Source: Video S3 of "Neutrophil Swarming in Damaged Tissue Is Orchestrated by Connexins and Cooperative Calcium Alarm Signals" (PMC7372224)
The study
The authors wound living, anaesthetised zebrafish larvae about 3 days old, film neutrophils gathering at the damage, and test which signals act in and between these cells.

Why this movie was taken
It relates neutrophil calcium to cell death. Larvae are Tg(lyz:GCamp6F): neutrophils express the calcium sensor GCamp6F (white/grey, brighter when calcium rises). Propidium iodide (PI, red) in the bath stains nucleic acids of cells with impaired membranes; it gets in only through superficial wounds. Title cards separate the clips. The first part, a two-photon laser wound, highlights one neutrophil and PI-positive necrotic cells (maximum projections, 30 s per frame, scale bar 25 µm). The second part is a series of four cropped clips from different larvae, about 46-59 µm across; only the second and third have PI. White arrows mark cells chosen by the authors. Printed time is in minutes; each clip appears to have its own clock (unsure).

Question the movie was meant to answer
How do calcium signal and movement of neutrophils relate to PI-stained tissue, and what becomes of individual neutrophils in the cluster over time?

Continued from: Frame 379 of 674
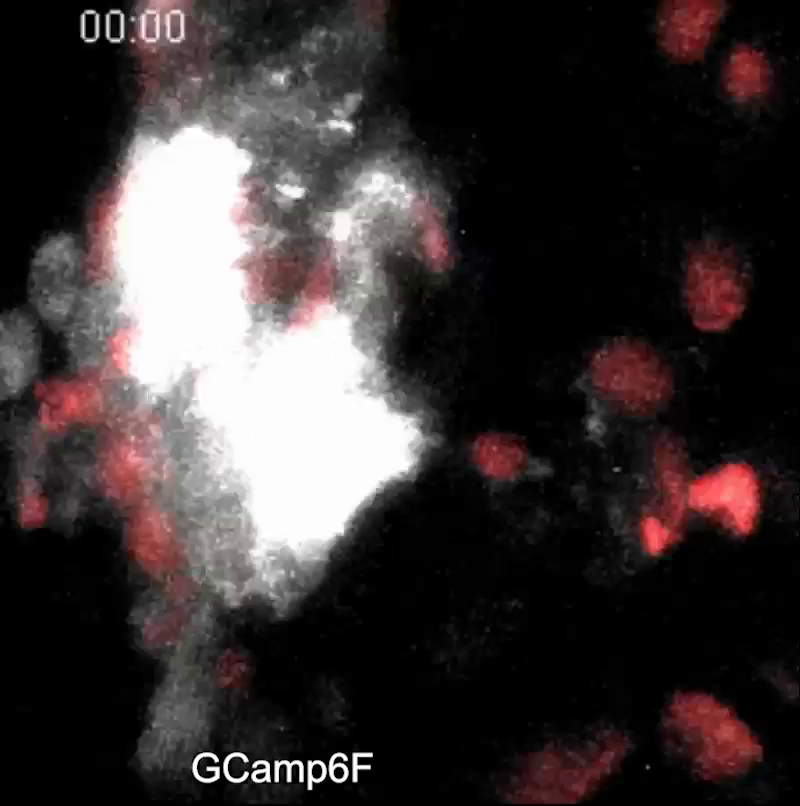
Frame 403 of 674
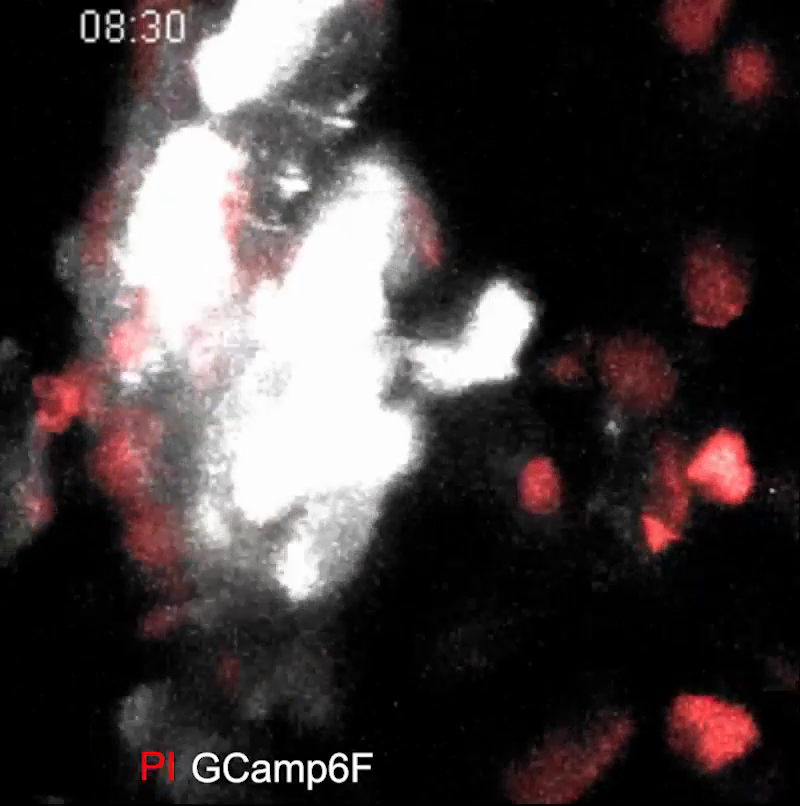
A high-calcium neutrophil leaves the cluster, contacts a dead cell and then goes dark without clearly dying. Its GCamp6F-saturated tip reaches the isolated PI-positive nucleus, itself probably a neutrophil corpse, at 02:00, and a broad head presses against it at 04:00. By 05:30 the arrowed cell stretches past the nucleus, with part already dimmer. At 06:30 only a faint ghost remains, but at 07:30 it is brighter again as two smooth lobes beside the nucleus, before almost disappearing by 08:30. A ruptured cell should not recover signal, so part of the change is probably falling and rising calcium in a swollen, closed cell whose diluted sensor is nearly invisible when calcium is low. Lysis by 08:30 remains possible.

No new stained nucleus lies within the ghost, which also argues against full rupture so far. A small PI-positive body of unknown origin is visible farther out from 05:00.

At 08:30 another saturated neutrophil extends toward that body, while a further one has moved in beside the cluster: high calcium does not by itself stop movement.

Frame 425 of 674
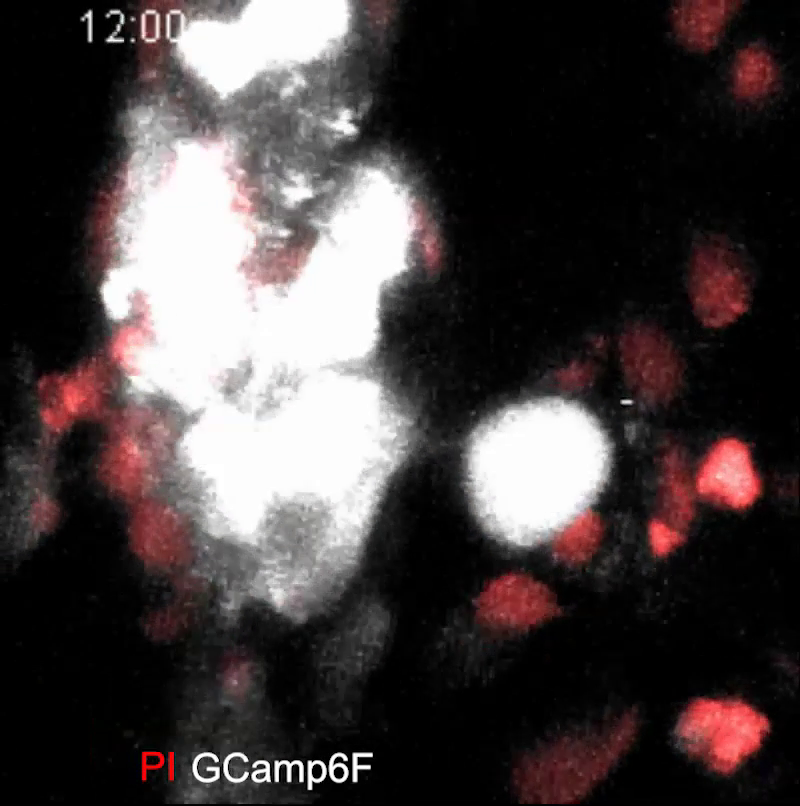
A neutrophil now dies in a way that PI confirms. At 10:00 a moderately GCamp6F-positive cell, roughly 8-9 µm across, lies beyond the cluster without visible PI. By 10:30 its sensor is gone and a new PI-positive nucleus occupies its place, persisting at 12:00. Loss of cytosol and entry of dye within 30 s indicate membrane rupture. The compact stain shows no obvious NET-like spread. The cell lies within about 2 µm of where the neutrophil arrowed at 05:30 faded, so it is probably that cell, its calcium rising once more just before rupture; nothing was visible there at 08:30-09:30, so replacement by another cell is possible. It is the second death at this exit in this larva.

The neutrophil arrowed at 09:30 reaches the small PI-positive body. By 10:00 smooth lobes lie beside the PI-positive nuclei, either one deformed cell or two overlapping cells. They brighten at 10:30, and by 11:00 one saturated sphere of about 11 µm remains. It probably gains calcium while losing shape control, its membrane still holding the sensor. The upper lobe may have been drawn into it.

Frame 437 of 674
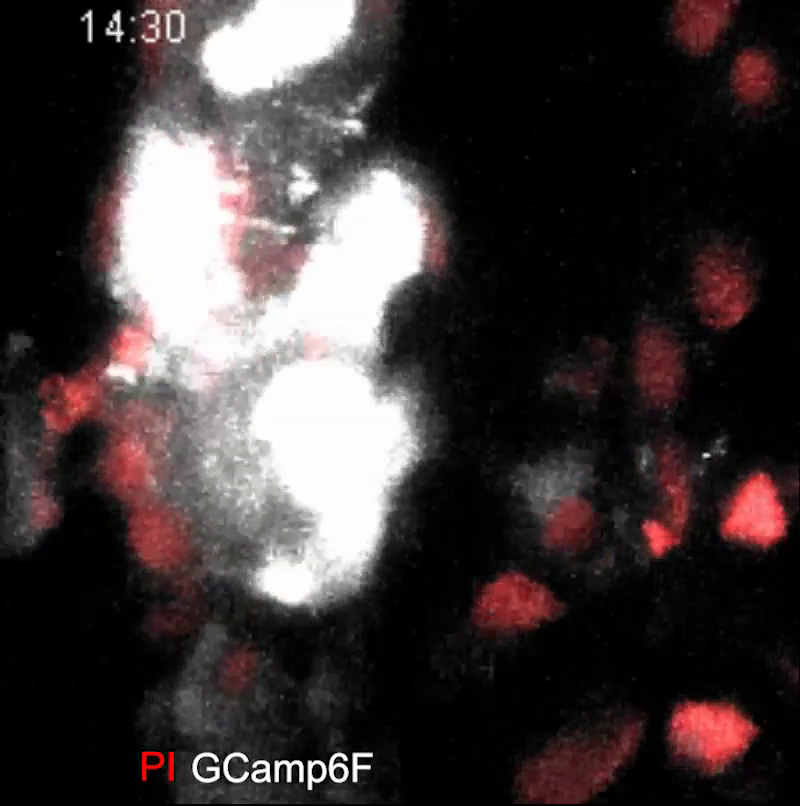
The swollen neutrophil has abruptly gone dark, by bursting or by losing its calcium. Its sphere stayed smooth and saturated with GCamp6F from 12:00 to 13:30, widening from about 11.5 to 12.4 µm. Because volume rises with the cube of diameter, this slight widening implies about a quarter more volume, probably water entering faster than the cell could export ions. By 14:30 the sphere is gone, leaving a dim patch of about 5 µm. Rupture would explain this, but swollen neutrophils in the second larva became almost invisible and then bright again, so a dark, intact cell is a real alternative. The bright phase lasted minutes, while the loss took no more than one.

No new PI-positive nucleus appears in the remnant. The stained nucleus beside it was already present at 12:00, partly covered by the sphere, so a death here lacks PI confirmation; dye may simply lag.

In the cluster, the flank near the PI-positive nuclei dims while a rounded profile beside it stays saturated, so calcium still differs between neighbouring neutrophils.

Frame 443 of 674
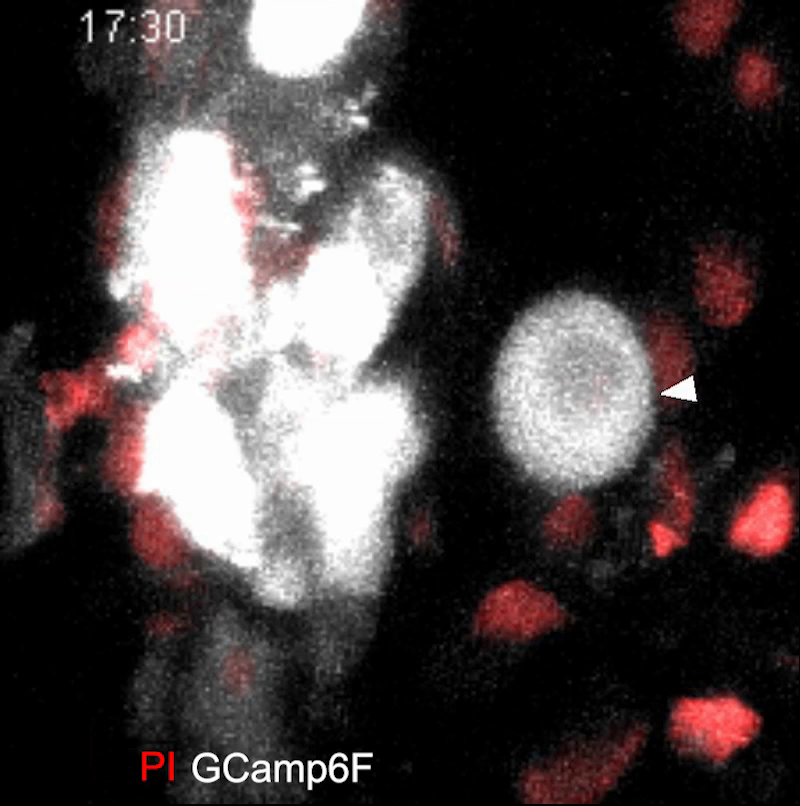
A swollen neutrophil becomes visible through rising calcium, having already rounded up while almost dark. At 15:30 only a very faint round outline lies beyond the cluster, about 6 µm from where the last sphere vanished. By 16:30 it is an even, dim body of roughly 11 by 15 µm, and by 17:30 it is bright but only slightly larger. GCamp6F must therefore be reporting calcium entering a closed, swollen cell, perhaps as its ion control fails, although sensor moving into view cannot be excluded. The dimmer centre is probably its nucleus. Faint PI there was already present at 14:30 and fits the small stained body seen since 05:00, overlapping in projection.

This may be the previous sphere, darkened and then refilled with calcium while shifting a few micrometres, or a second one. The absence of a new nucleus at the old site favours one cell.

In the cluster, the flank beside the PI-positive nuclei becomes saturated again by 17:30 while a neighbouring neutrophil's tip dims, so calcium shifts cell by cell within about a minute.

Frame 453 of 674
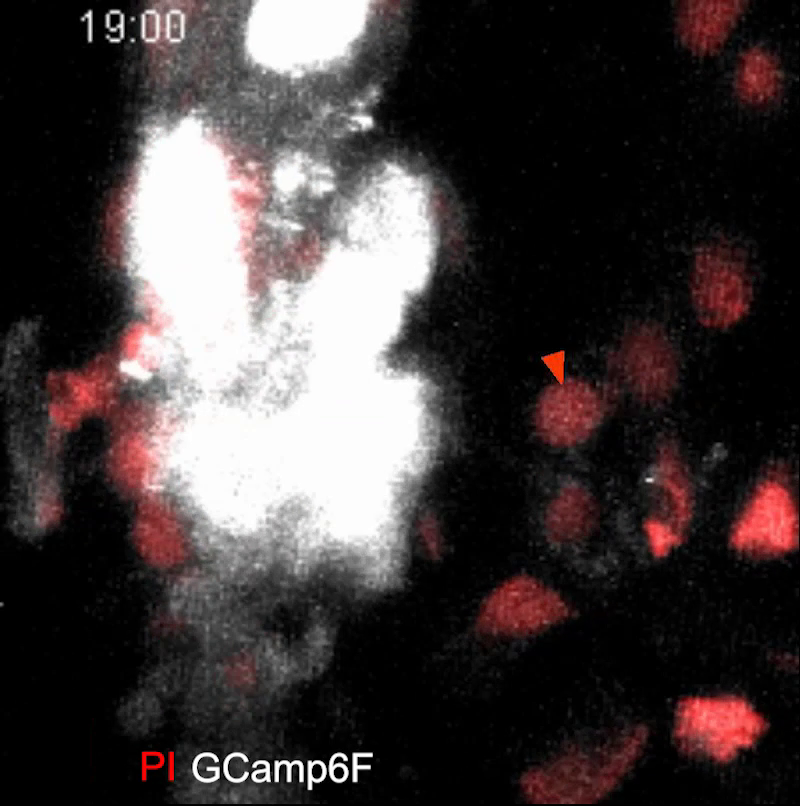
The swollen neutrophil loads its cytosol with calcium right up to rupture, and PI now supports its death. From 17:30 to 18:00 its GCamp6F signal rises further while its size, about 14 µm, does not change, so calcium is still entering a closed cell. By 19:00 all the sensor is gone, and a PI-positive nucleus of roughly 4-5 µm lies within its former outline. Probably the overstretched membrane failed within that minute, releasing cytosol and admitting dye. This is the death already seen in the first larva at 54:30-55:30, now in close-up; there the nucleus kept gaining stain for minutes afterwards, so it was newly exposed. The nucleus is round, without evident lobes, and its DNA stays confined, giving no sign of a spread NET. The stained nucleus beside it was already visible, now merely uncovered.

By 19:00 neutrophils in the cluster saturate more broadly, including dim areas between them. ATP from the burst cell could contribute, but one upper neutrophil was brightening at 18:00, before the rupture.

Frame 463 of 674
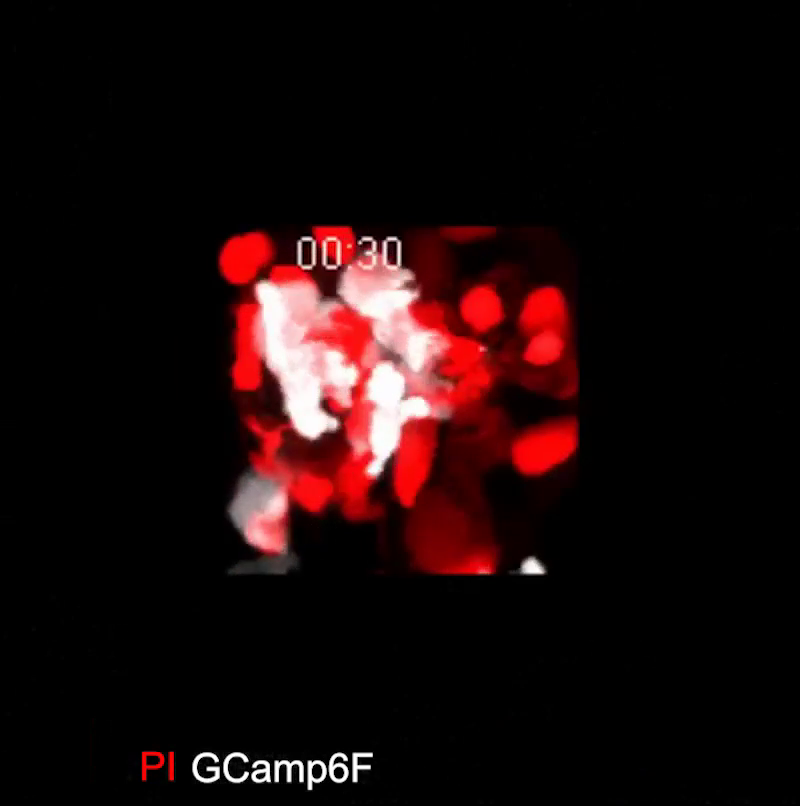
In another larva, neutrophils have gathered directly within densely packed membrane-compromised cells, so the link between high neutrophil calcium and necrotic tissue recurs in a second PI-stained wound. PI-positive nuclei and irregular, smeared stain, probably debris from burst cells, surround and fill the gaps between them. Two elongated neutrophils in the middle saturate GCamp6F, one with a side branch, a shape that suggests a cell crawling or probing between corpses despite high calcium. Others beside them are intermediate, and one at the margin is dim although it touches stained material, so contact alone again does not fix the calcium level.

Several neutrophils, including a rounded one at the cluster's edge and the dim marginal cell, show PI and GCamp6F together. They could overlie dead nuclei, have engulfed stained debris, or be starting to leak; retained sensor argues against full rupture. A single time point cannot decide, nor show who is moving.

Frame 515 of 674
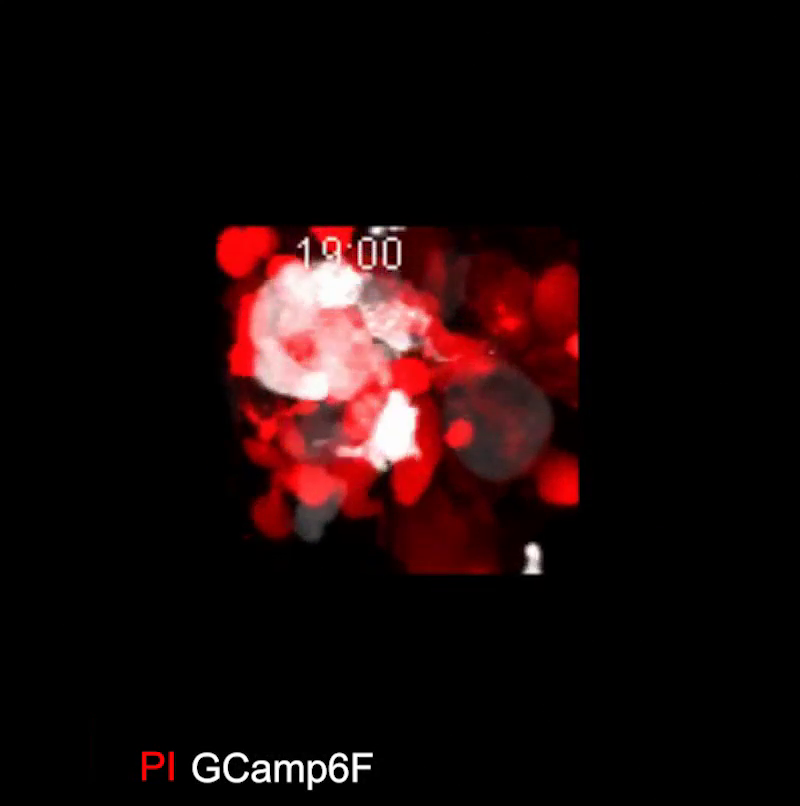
A neutrophil swells and appears to become permeable to PI before losing its cytosol. At 05:30-06:00 the arrowed cell is a dim, smooth wedge against a saturated neutrophil, already fainter than at 03:30. It rounds up by 10:00, and by 19:00 it is about half again as wide as at 06:00, very roughly 13-17 µm. That is about a threefold rise in volume, while GCamp6F falls to a little under half: dilution by entering water can account for all of the dimming, and no sensor need have escaped. No calcium surge is evident during swelling, unlike in the first larva.

A compact PI-positive body of about 4 µm, faint within it at 13:00-13:30, is brighter at 14:00 and strong by 19:00. This is probably its nucleus, pushed to one side. PI is far smaller than GCamp6F, so limited membrane leaks could admit dye while holding back protein. Retained sensor excludes complete rupture, not membrane damage. A neighbouring corpse overlapping in projection remains possible, but no spread NET is evident.

Meanwhile, the central saturated neutrophil extends and contracts, and by 19:00 intermediate-signal neutrophils ring a PI-positive patch, perhaps enclosing debris.

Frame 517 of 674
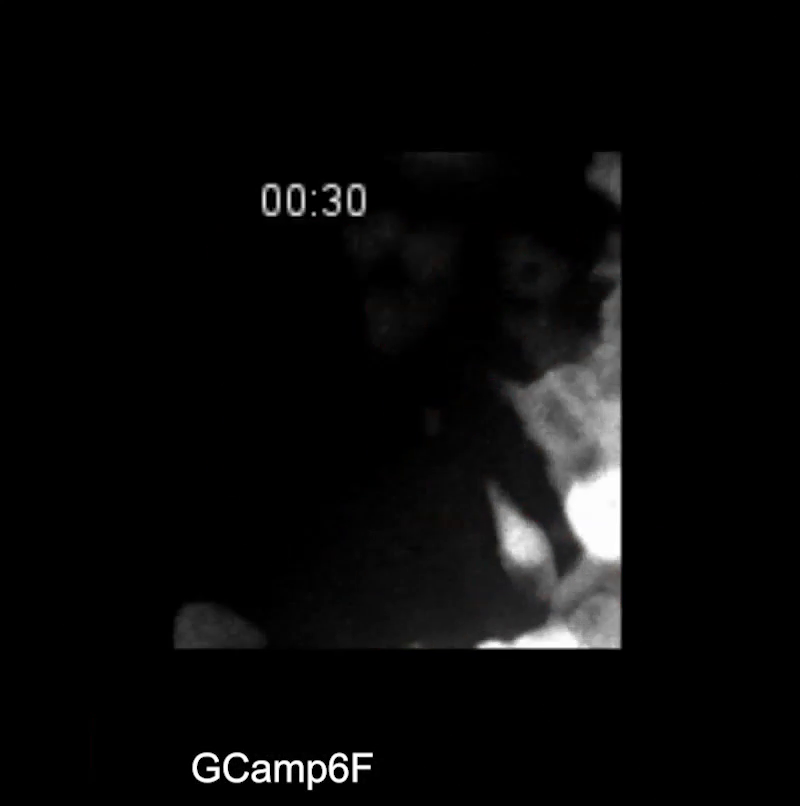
In a fourth larva, neutrophils again sit in a packed cluster whose members differ in calcium. One smooth, rounded cell, about 10 µm across, saturates GCamp6F, while the neutrophils pressed against it stay intermediate, so high calcium is not simply shared through contact. Darker ovals within the intermediate cells are probably nuclei, where the sensor is sparse. A spindle-shaped neutrophil with moderately high calcium tapers to a point away from the cluster, a shape that fits crawling or a stretched, retracting tail; one time point cannot give its direction.

The saturated cell's roundness could be early loss of volume control, as in earlier larvae, or simply contraction. A dim, smooth body apart from the cluster could be a swollen, sensor-diluted neutrophil or a resting one. Fainter round outlines may be leaky cells or autofluorescent tissue.

Without PI, rupture here must again be inferred from abrupt sensor loss. The previous larva's swollen cell still held sensor at 19:00, leaving its final lysis unseen.

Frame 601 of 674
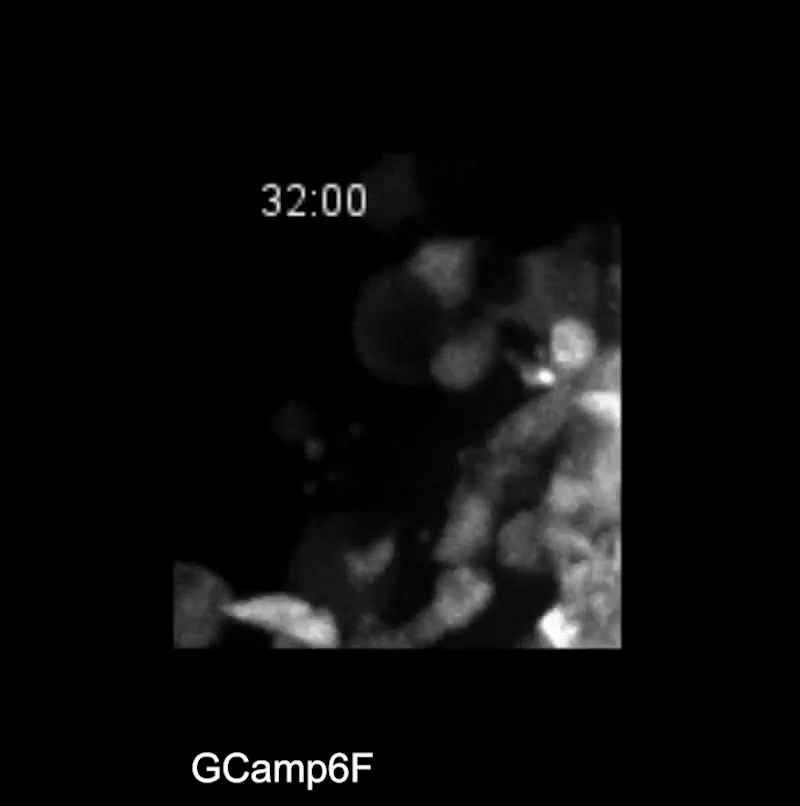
Neutrophils keep emerging at one exit of the cluster, and each in turn passes into a swollen state there. A large faint sphere is already visible at 01:30 and arrowed at 02:00. It brightens at 03:00 as a high-calcium neutrophil touches it, and by 04:00 only that bright neutrophil is distinct. Another faint sphere occupies the place at 10:00-13:00 and is gone by 14:00. The round profile arrowed at 16:00 saturates GCamp6F against a saturated lobe; dim rounded outlines follow at 17:30-18:30 and fade by 21:30. Whether each lysed, lost calcium or was hidden is unresolved.

By 28:30 another arrowed neutrophil is an even, dim sphere of roughly 10-13 µm. It brightens by 30:00, then is absent at 31:00 with only small fragments nearby, which suggests rupture within a minute of a calcium rise. A very faint round body several micrometres away was already beside it at 29:00-30:00, so it is a second swollen cell, not the first displaced. By 32:00 a new faint sphere lies beside the former position of a blunt process, so swelling is serial, as in the second larva.

Meanwhile, cluster calcium becomes less saturated after about 22:00, and elongated neutrophils occupy the once-empty gap by 32:00. The group may be loosening, though newcomers could also fill this space. Without PI, no death is confirmed.

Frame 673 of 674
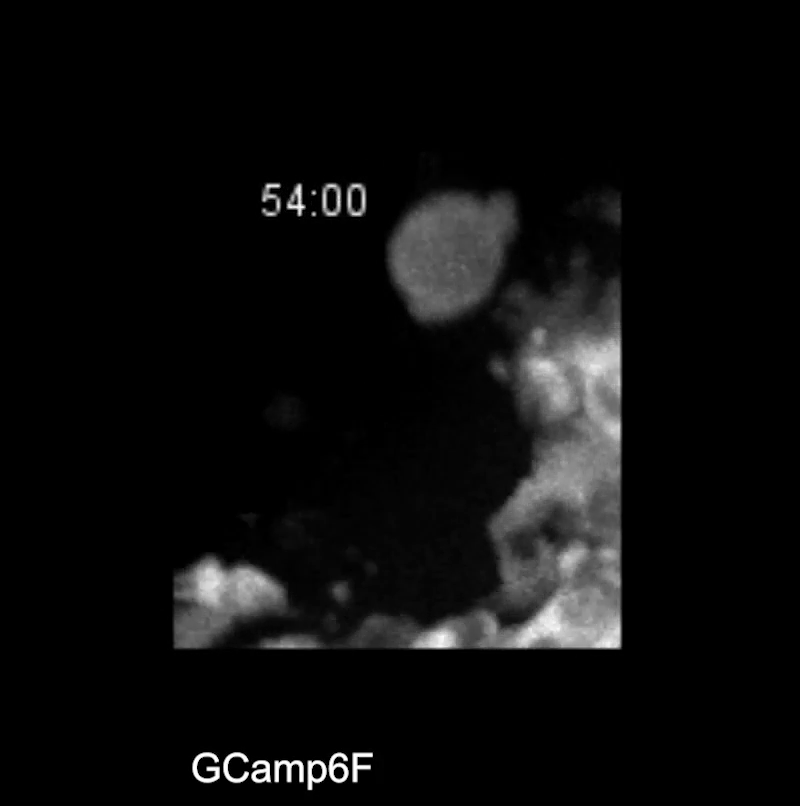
Several swollen neutrophils coexist and end independently. The sphere that was faint at 32:00 brightens by 35:30, dims by 42:30, fades to an irregular patch at 44:30 and is gone by 45:30, swollen for about 12 minutes. A rounded neighbour, dim behind it at 43:30, brightens from 45:30 and is still intact at 54:00.

The oval arrowed at 38:00, perhaps derived from a cup-shaped neighbour, disappears between 41:00 and 42:00. It does not become the sphere arrowed at 42:00: at 41:00 both are visible. That sphere lies where a faint round body had persisted since about 29:00; barely above background until 39:00, it rises at 40:00 and saturates at 41:00. It is probably one cell, swollen at low calcium for at least 10 minutes before calcium flooded in, perhaps helped by contents of the failing oval, though nothing here reports that. It then dims as a sphere of about 15-18 µm, with neighbours crawling against it. Between 53:30 and 54:00 it vanishes, leaving small fragments. Rupture within 30 s is likely, though unconfirmed without PI.

My suggestion that the cluster was loosening now looks premature: parts saturate again at 42:00, and the gap empties by 54:00. Neutrophils along its edge keep reshaping, so swelling remains a fate of individual cells.

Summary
Neutrophils turn tissue damage first into a brief shared alarm, then into lasting, cell-specific calcium responses. In the first larva, a laser wound beside the CHT triggered a GCamp6F rise in many neutrophils within one 30 s interval, up to about 100 µm away. By 02:30 most had dimmed, but one at the wound border stayed saturated among PI-positive cells. The highlighted neutrophil touched PI-positive material at 05:00, brightened at 05:30, dimmed, then saturated at 06:30. A cluster formed by 12:30 and kept a saturated core. Channel opening by ATP and leukotriene release are plausible links, but were not measured.

Neutrophils then left cluster edges, often one after another at the same exit, and swelled into smooth spheres, probably through failed ion and volume control. In the first larva PI-positive nuclei replaced neutrophil bodies at about 36:30, 47:00 and 55:30; the last two appear again in close-up in the compilation (frames 379-461), so they count once. A swollen cell in the third larva gained PI while keeping its sensor until 19:00. Spheres in the second and fourth larvae dimmed, rebrightened or vanished without PI to confirm death. Most neutrophils kept reshaping around these individual events.

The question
The movie answers partly. Contact with necrotic tissue precedes strong, fluctuating calcium in one followed neutrophil (frame 127), and high-calcium clusters lie among PI-positive cells in both PI-stained larvae (frames 379, 463). Yet the early wave needs no contact (frame 43), dim neutrophils also touch stained material, and high-calcium cells still crawl (frame 403). Calcium therefore does not simply mean stopping.

Some clustered neutrophils swell and die; sensor loss with new PI supports this best in frames 211 (36:30), 425 and 453. Others persist. Deaths without PI remain inferred, because low calcium alone can make a swollen cell nearly invisible. Neutrophils can also expel chromatin-bearing balloons (PMC8298094), so a sphere need not be a whole cell. Saturation and projection hide individuals, and the selected clips cannot give death frequency or prove that contact or calcium causes death.

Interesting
1. Calcium can surge after swelling. A sphere dimmed more than tenfold and was bright again in the same place at 27:30 (frame 377); a faint body saturated at 41:00 after at least 10 minutes (frame 673); another brightened at 15:30-18:00 just before rupture (frames 443-453). Calcium overload may therefore be a late step, and darkness is not death. Moderate to high confidence for the surge, lower for its role. Test with a calcium-insensitive volume marker and fast 3D imaging.

2. Dye entry may precede loss of cytosol. One swollen cell took up PI over several minutes while its sensor fell no more than dilution predicts (frame 515), whereas another lost sensor and gained PI within 30 s (frame 425). Small pores before rupture could explain the former. Low to moderate confidence, as a corpse may overlap. Test with different-sized dyes and gasdermin or NINJ1 loss.

3. Death recurs at the same cluster exit (frames 211, 335-377, 601). In the first larva a neutrophil pressed against a fresh, probably neutrophil, corpse and then probably died beside it. A dying neutrophil may attract or damage the next, or the site may be harmful. Low confidence, because clips were chosen and the saturated core may hide deaths. Test by lysing single neutrophils at cluster edges and mapping later deaths against controls.

